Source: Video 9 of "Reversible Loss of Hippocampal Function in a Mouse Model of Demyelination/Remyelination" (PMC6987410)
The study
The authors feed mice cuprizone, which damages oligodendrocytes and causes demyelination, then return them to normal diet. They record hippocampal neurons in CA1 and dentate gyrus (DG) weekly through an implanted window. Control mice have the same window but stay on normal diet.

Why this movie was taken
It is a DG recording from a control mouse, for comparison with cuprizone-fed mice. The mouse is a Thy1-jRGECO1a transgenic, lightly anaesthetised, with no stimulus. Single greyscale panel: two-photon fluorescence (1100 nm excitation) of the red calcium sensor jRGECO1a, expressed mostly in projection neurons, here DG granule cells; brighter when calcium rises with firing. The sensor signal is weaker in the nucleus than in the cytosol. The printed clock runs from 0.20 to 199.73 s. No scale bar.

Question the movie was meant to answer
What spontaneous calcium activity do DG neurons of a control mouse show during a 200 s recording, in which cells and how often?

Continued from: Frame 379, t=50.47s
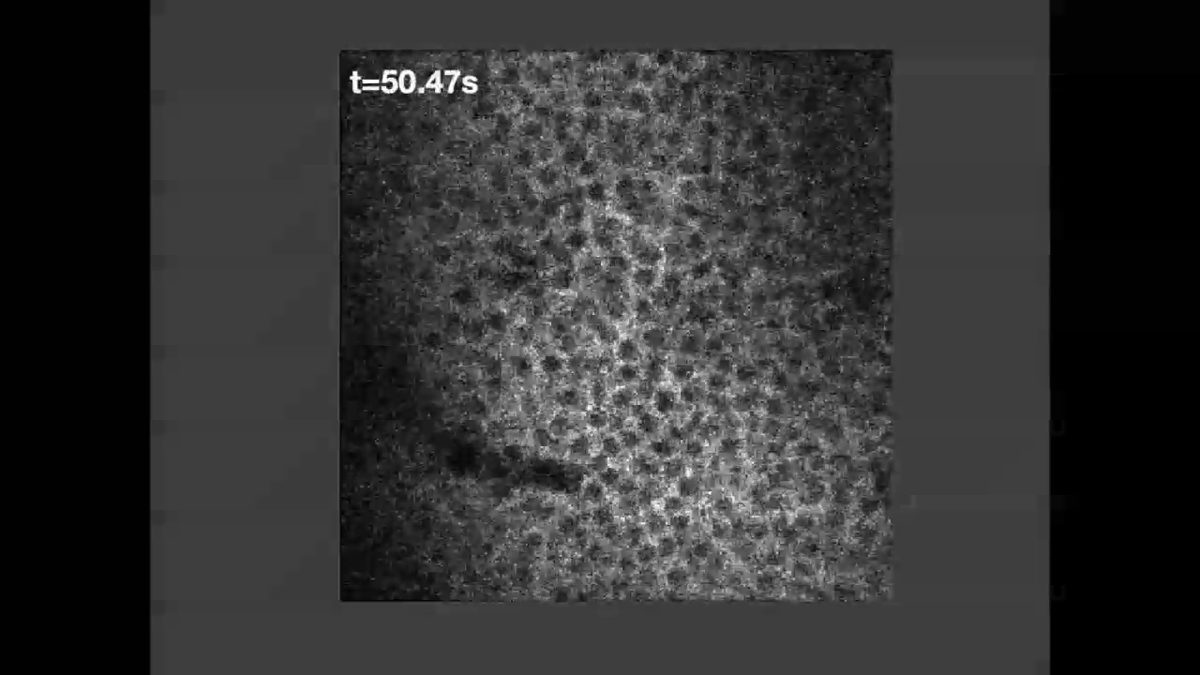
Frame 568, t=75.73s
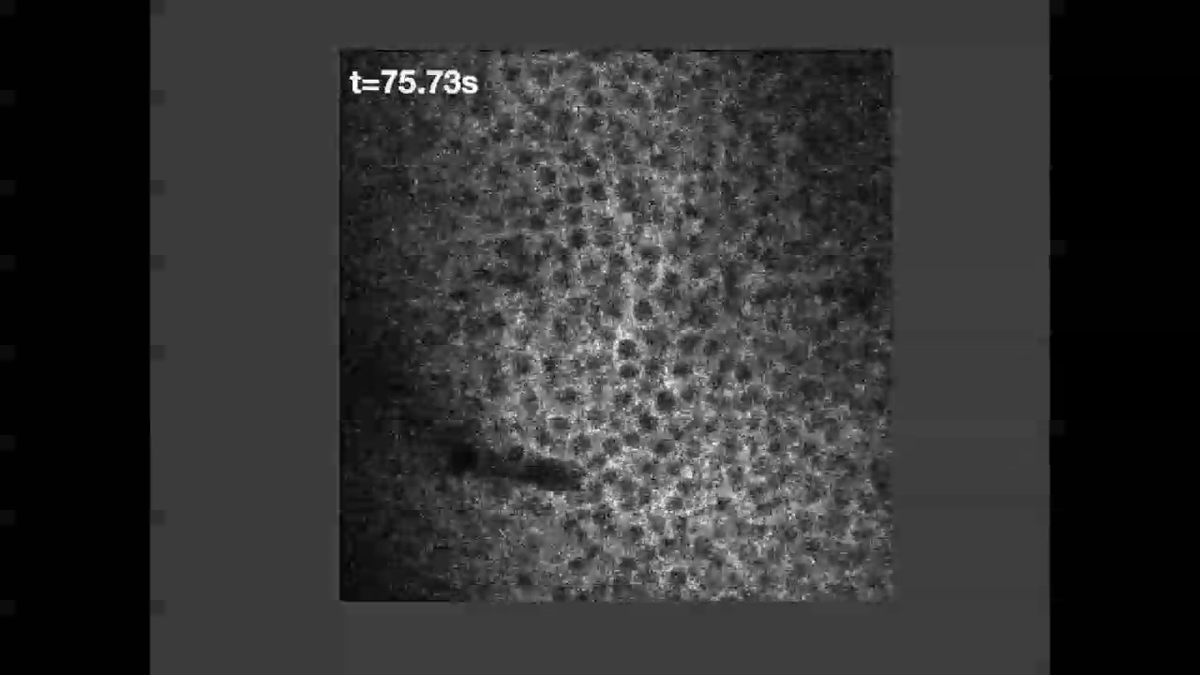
The granule cells show no somatic jRGECO1a rise and decay that I would call firing in this 25 s, consistent with sparse activity under strong inhibition. A strong transient across a soma should have stood out; weak or very brief ones could still be missed.

The nearest candidate is the far end of the bright path, where a curved stretch between nuclei stays visible from 50 to about 67 s and is fainter by 75 s. Its repeated return in the same place, with a signal that stays within a few per cent of its usual level, weakens the case for the local calcium entry I considered at 12 to 16 s and 28 s. A sensor-rich dendrite or group of rims is more likely, though slow dendritic calcium cannot be excluded.

The cell with the clear dark nucleus keeps its bright rim on the path side through 75 s. That persistence again favours standing sensor or focus differences, although tonic calcium would look similar.

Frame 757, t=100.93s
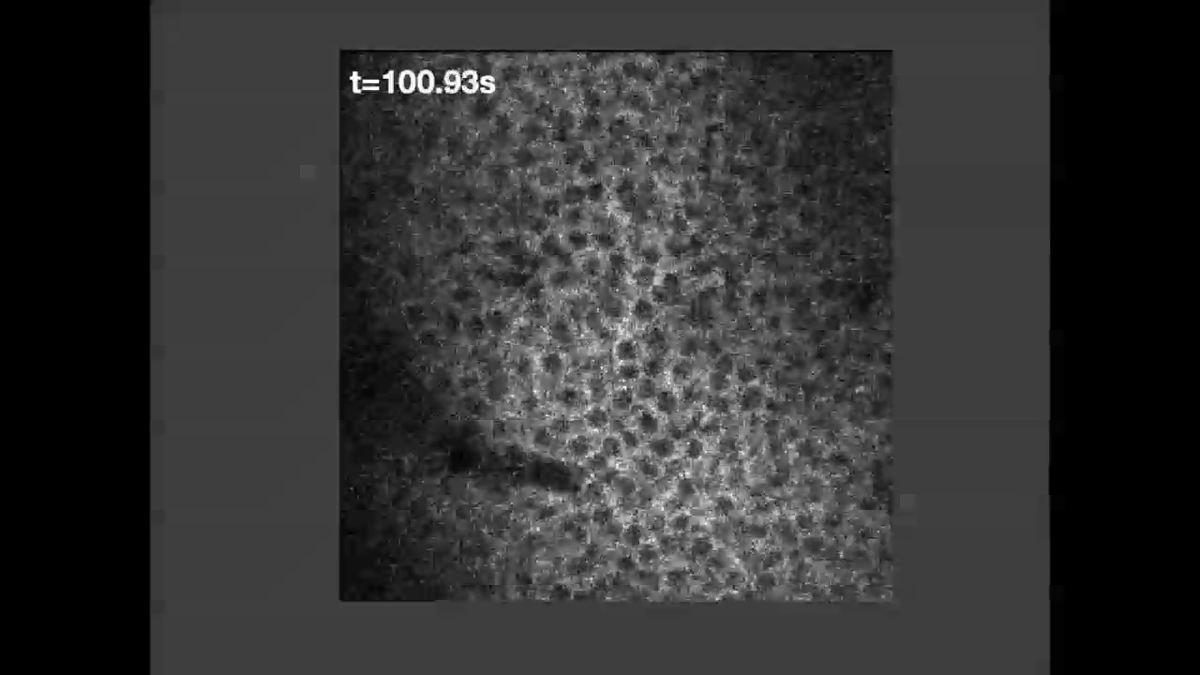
Granule cells now show activity, still very rare. At 80.6 s a small spot about three cell widths to the side of the bright path's far end brightens by about 30% and decays over roughly a second. It is about half a cell wide, so it is probably a process or the edge of an out-of-focus soma. At 83.8 to 84.2 s the granule cell next to the clear-nucleus cell, on the side away from the path, brightens across its soma, including the rim the two cells share, by about 25% and dims over the next second. That is the onset and decay expected of a spike or short burst, and the first transient here that covers a whole soma.

The clear-nucleus cell itself does not join in. Its rim looks nearly complete at about 80 s, loses definition at 84 s, regains it by 88 s and is weaker by 96 to 101 s, but these changes stay within the flicker of other cells' rims and partly follow coarse encoding. A small bright patch beside the path at about 88 s is also within that flicker.

The bright path survives in the same place but looks softer at the end. Its persistence favours standing sensor or process density, while the late softening alone cannot show that tonic calcium fell.

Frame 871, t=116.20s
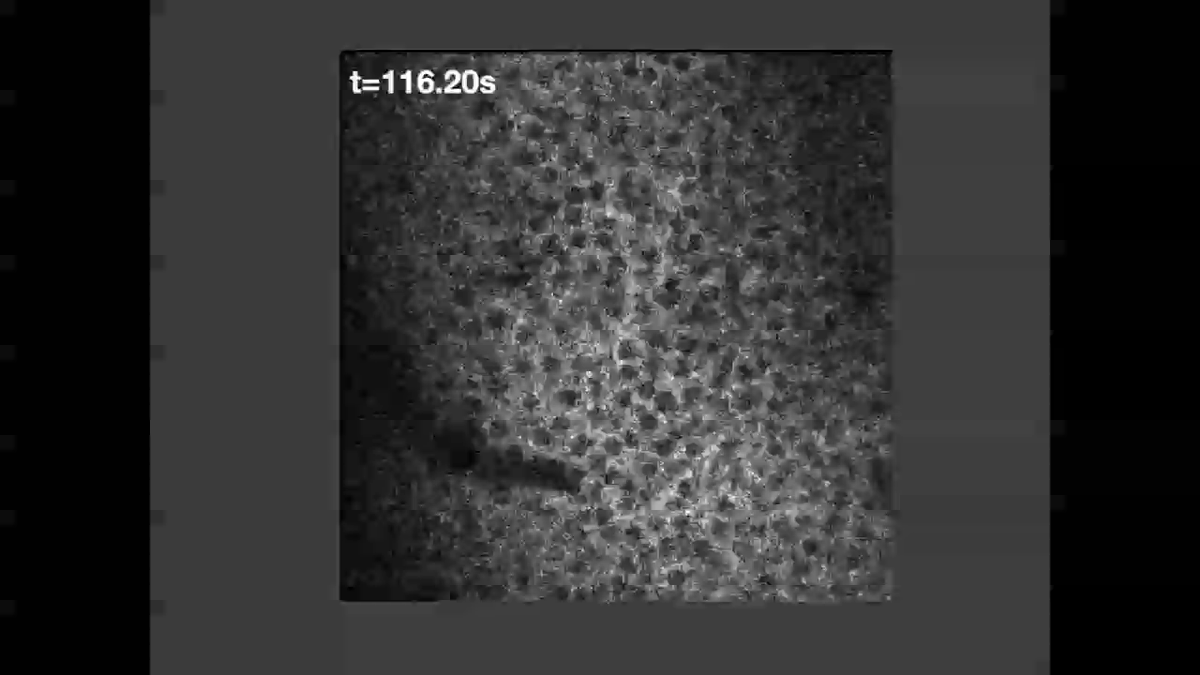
Granule cells fire in two brief clusters, the clearest activity so far. At 103.4 s a spot beside the end of the probable vessel brightens by up to 40% and is nearly gone by 104.6 s. It fills only about half a cell, so it is probably a process or the cap of an out-of-focus soma. At 103.8 s a soma-sized area about two cells from the clear-nucleus cell brightens by about 24% and decays over a second. At 109.0 s the neighbour of the clear-nucleus cell that brightened at 84 s does so again. At 109.4 s a soma-sized profile about three cells beyond the end of the vessel gives the largest transient, rising about 40% within half a second and fading by 110.6 s, while a small spot beyond the far end of the path rises with it.

The sharp onsets, fast decays and unchanged neighbours fit calcium entry. Two or three sites active within half a second could share an entorhinal input; in awake, immobile mice granule cells also show sparse synchronous events (PMC7987346). So few events make this only a suggestion.

The bright path, soft at 101 s, is distinct again by 103 s and stays within a few per cent of its usual level, so the softening was no lasting fall in calcium. At 116 s the path, rims and nuclei lose definition together, which is coarse encoding, not lost activity.

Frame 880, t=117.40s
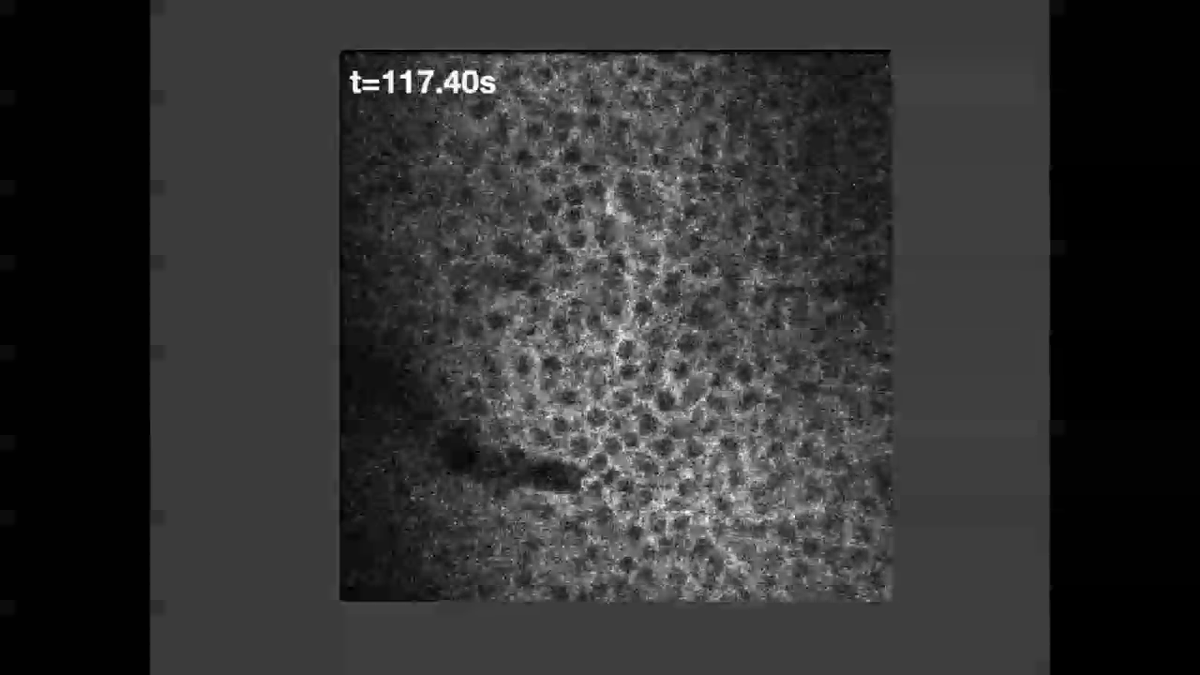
The granule cells show no jRGECO1a rise and decay that I would call firing in this 1.2 s, and with moments only 0.4 s apart a strong somatic transient should have been caught. The cell with the clear dark nucleus has its bright path-side rim back by 116.6 s, along with crisper nuclei across the layer. That shared recovery supports coarse encoding, not a fall in calcium, as the cause of the lost definition at 116.2 s.

The small bright patch between nuclei a few cells from that one, on the side away from the path, stands out at 116.6 and 117.0 s. This place is always brighter than its surroundings and did not rise above its usual level, so it is standing sensor-rich material, and the pale oval profile beside it at 117.4 s also shows no calcium rise. The far end of the bright path has a compact bright spot at 117.0 to 117.4 s, about a tenth above its normal level. That is close to the noise, fills no soma and is too weak to count.

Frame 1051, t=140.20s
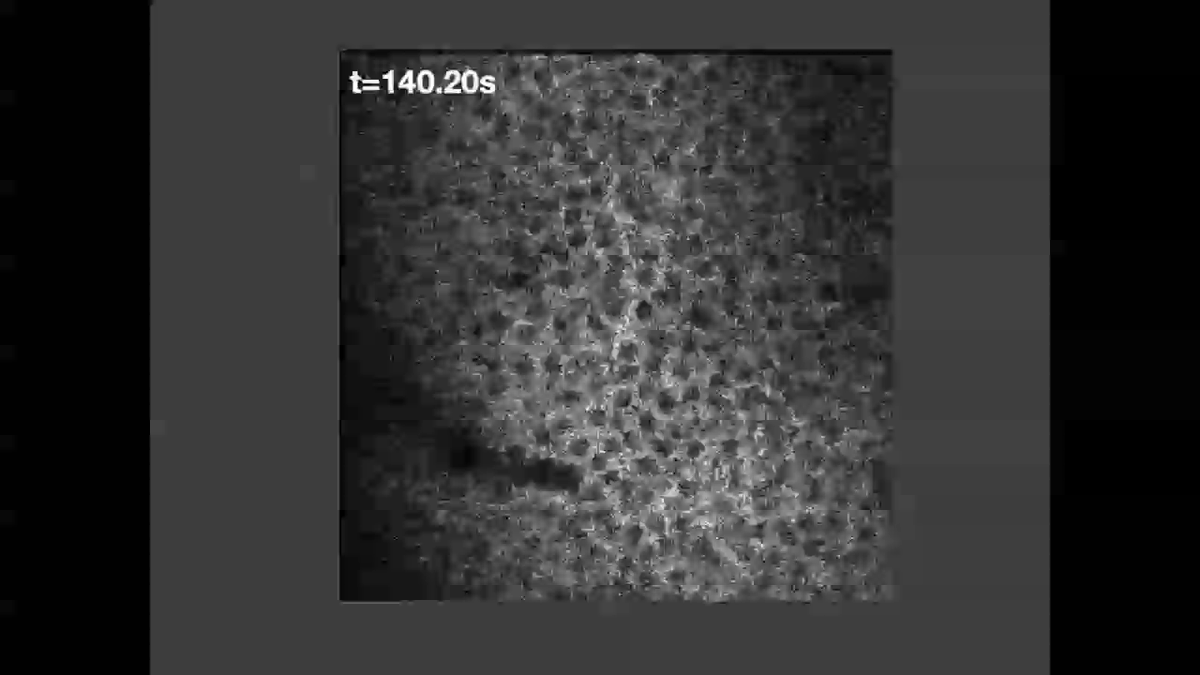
The granule cells have fallen quiet again after the brief events around 103 and 109 s: none of them gives a jRGECO1a rise and decay that I would call firing in these 23 s. A strong transient across a soma should have stood out, though weak or very brief ones could be missed.

The best candidate is a pale patch, roughly soma-sized, beside the far end of the bright path. It stands out at 125 s, is less distinct at 128.6 to 136.6 s and looks pale again at 140 s. No rise there exceeds the flicker seen at other times, and coarse encoding at 140 s blurs nuclei into cytoplasm, so a soma cut above its nucleus is likelier than two transients in one cell.

The curved rim and pale oval profile seen at 117.4 s are no longer distinct by 121.4 s, which fits an encoding effect.

The bright path and its neighbouring rim on the clear-nucleus cell persist, again favouring standing sensor or process density.

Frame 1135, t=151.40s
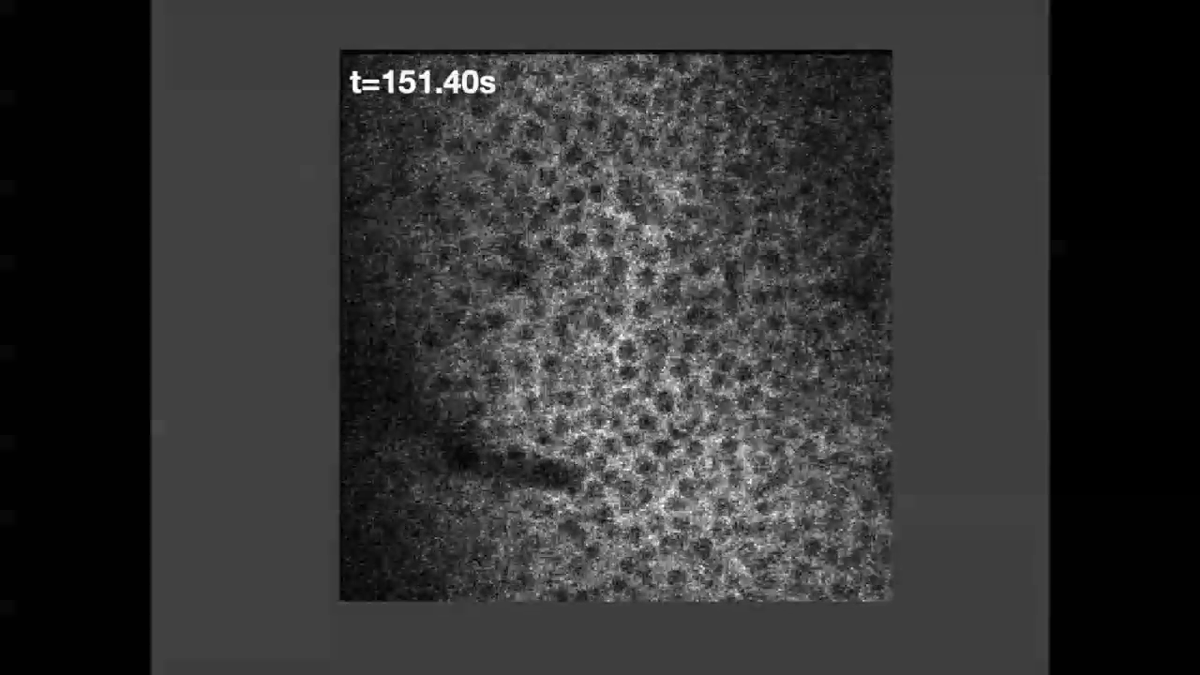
The granule cells stayed quiet for another 11 s, with no somatic jRGECO1a rise and decay that I would call firing. The best candidate is the far end of the bright path, where a compact patch stands out at about 142 s. Bright material remains near there through 148 s and again at 151 s, without an onset or decay beyond ordinary flicker, so sensor-rich rims or dendrites are likelier than a burst. Weak dendritic calcium entry remains possible.

The pale, soma-sized patch seen beside that end at 140 s is not distinct by 142 s, when dark nuclei reappear across the layer. That shared recovery supports coarse encoding as the cause of the pale look.

The path and the bright rim of the clear-nucleus cell persist to 151 s, as standing structure should. After the brief transients near 103 and 109 s, this control dentate is again almost silent.

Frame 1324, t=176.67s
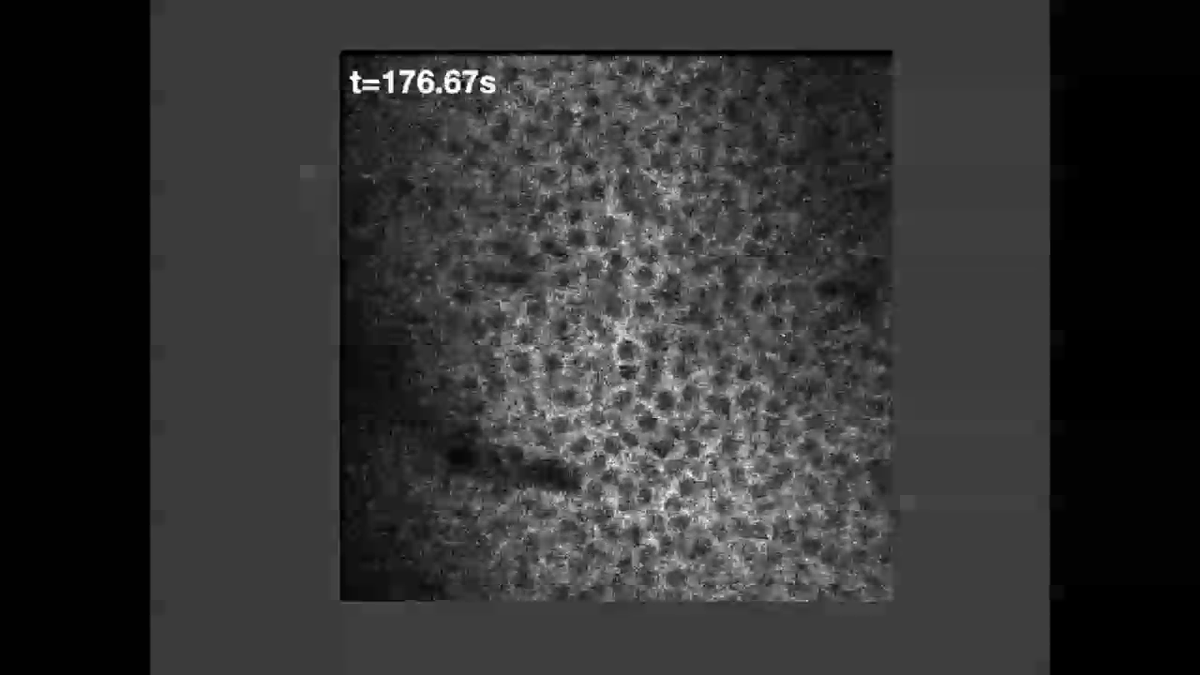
The granule cells stayed quiet for another 25 s, with no somatic jRGECO1a rise and decay that I would call firing. The nearest to it are two faint rises of about a fifth at 167.3 s, at separate places in the layer. They are at the limit of the noise, so I would not count them.

The cell with the clear dark nucleus is bright mainly where it meets the path until about 164 s, has a poorly defined rim at 168 s and a nearly closed ring at 172 and 176 s. Calcium entering the whole soma could do this, but the rim's overall signal stays level within the flicker common to all cells, so standing sensor in the rim remains likelier. Small bright patches near that cell at about 156 and 168 s are no larger than that flicker and fall at moments of coarse encoding.

The path's far end looks fainter by 176 s, as it did at 75 s before returning, so this need not mean falling calcium. Strong transients across a soma look absent here; weak or very brief ones could be missed.

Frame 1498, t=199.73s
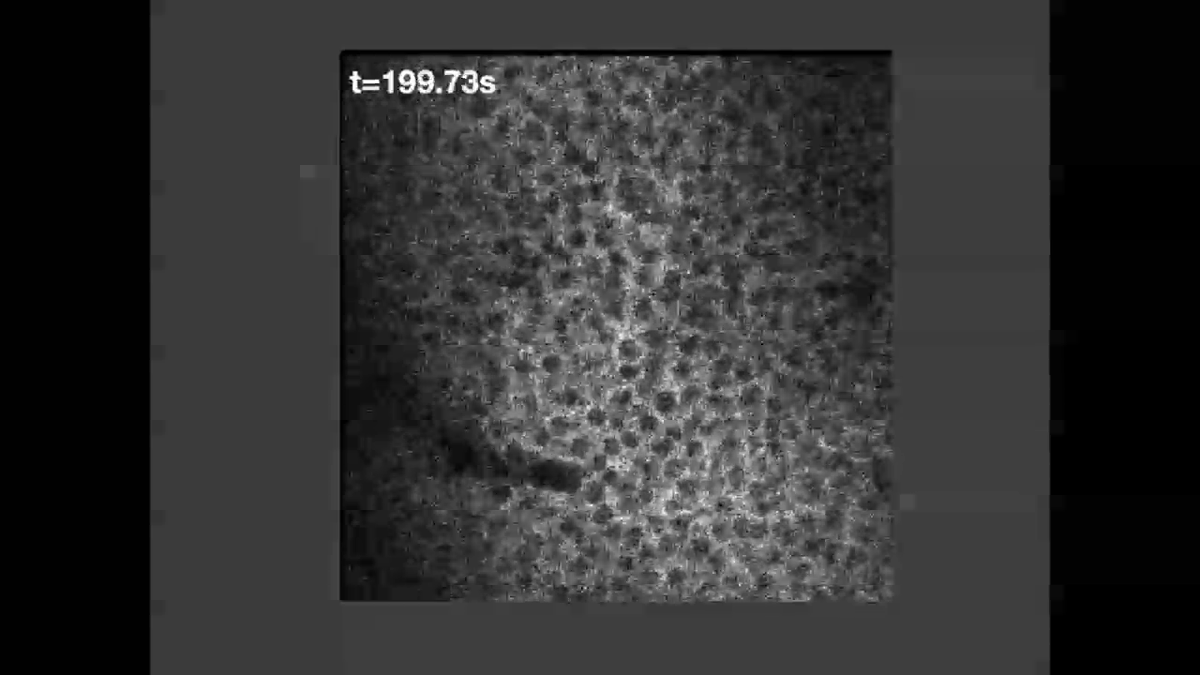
The granule cells end the recording as quiet as they began it, with no somatic jRGECO1a rise and decay that I would call firing in these last 23 s. The best candidate is still the cell with the clear dark nucleus: its ring has weakened by 180 s, is bright and nearly closed at about 196 s, strongest where it meets the path, and is weaker again by 199.7 s. These changes stay within the rim's usual flicker, and 196 s is a moment of coarse encoding, so standing sensor remains likelier than a transient. A small bright patch among cells beyond the probable vessel at 181 s fills no soma and is no brighter than ordinary noise.

The path's far end, faint at 176 s, is traceable again at the close, so that dimming was not a lasting fall in calcium.

Over 200 s, this dentate shows a handful of brief transients, most of them in two clusters near 103 and 109 s, and no prolonged bursts. Low activity is expected for strongly inhibited granule cells under light anaesthesia: in anaesthetised rats none of five recorded granule cells spiked in over 15 min (PMC3909463). Weak or single-spike events would be lost in this noise, so the true rate is higher than the visible one.

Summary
Dentate granule cells normally fire rarely because local inhibition and a negative resting potential oppose their entorhinal input. When they fire, calcium enters and brightens jRGECO1a. In this unstimulated, lightly anaesthetised mouse the layer of about 300 cells was nearly silent from 0.20 to 199.73 s, but not completely. Eight brief transients rose within about half a second and decayed within about a second while neighbouring cells stayed unchanged. Four covered a soma: the neighbour of the clear-nucleus cell at 84 s and again at 109.0 s, a cell close by at 103.8 s, and a cell beyond the end of the probable vessel at 109.4 s, the largest at about 40%. Four filled only about half a cell (27.8, 80.6, 103.4 and 109.4 s) and were probably processes or the edges of out-of-focus somata.

A bright path between adjoining cells and the bright rim of the clear-nucleus cell kept their level within a few per cent throughout, so they are probably standing sensor-rich structure. That rim flickered no more than other cells' rims. The apparent softening at 84, 116 and 140 s came with coarse video encoding that recurs every 4 s. The layer dimmed by about 8% in the first 8 s, probably bleaching.

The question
The movie answers this in part. Three somata fired visibly, one of them twice, and four smaller sites each gave one transient. Eight events in about 300 cells over 200 s is roughly 0.01 per cell per minute, a lower limit: the movie was checked every 0.4 s, the sensor's signal halves in about 0.15 s in this type of mouse (PMC6181368), and soma-wide rises of 30% or less would mostly be lost in the noise. In awake, immobile mice granule cells gave about 1.4 events per minute with a more sensitive, slower sensor (PMC7987346). Isoflurane lowers dentate firing in mice (PMC11299216), so anaesthesia may contribute.

This recording is not typical of the study's dentate movies. The same search finds well over a hundred strong transients in each of four others, including Video 2, recorded before the cuprizone diet, and about sixteen in Video 8, from the same mouse after 53 days on the diet. Because the mouse and session here are uncertain, one quiet recording cannot represent control activity or show a cuprizone effect.

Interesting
Five of the eight transients fall in two half-second windows, 103.4 to 103.8 s and 109.0 to 109.4 s, more than chance would easily give. A shared entorhinal input could recruit a few cells together, as in the sparse synchronous events of awake, immobile mice (PMC7987346). My confidence is low to moderate with so few events; recording perforant-path axons at the same time would test it.

The smaller spots could be dendrites passing through the layer or caps of somata out of focus. Imaging several depths during such events would decide. The standing bright path could be a dendrite bundle or neighbouring cells with more sensor; tonic calcium is less likely. In these mouse lines jRGECO1a also accumulates in lysosomes (PMC6181368), which could add fixed bright grains. A calcium-independent label would help.

The granule cells' nuclei stay dark, as expected from the sensor's nuclear export signal, and no nuclear filling was reported in these lines (PMC6181368). Sensor toxicity is therefore an unlikely reason for the quiet, with moderate confidence; responses to perforant-path stimulation would test it.

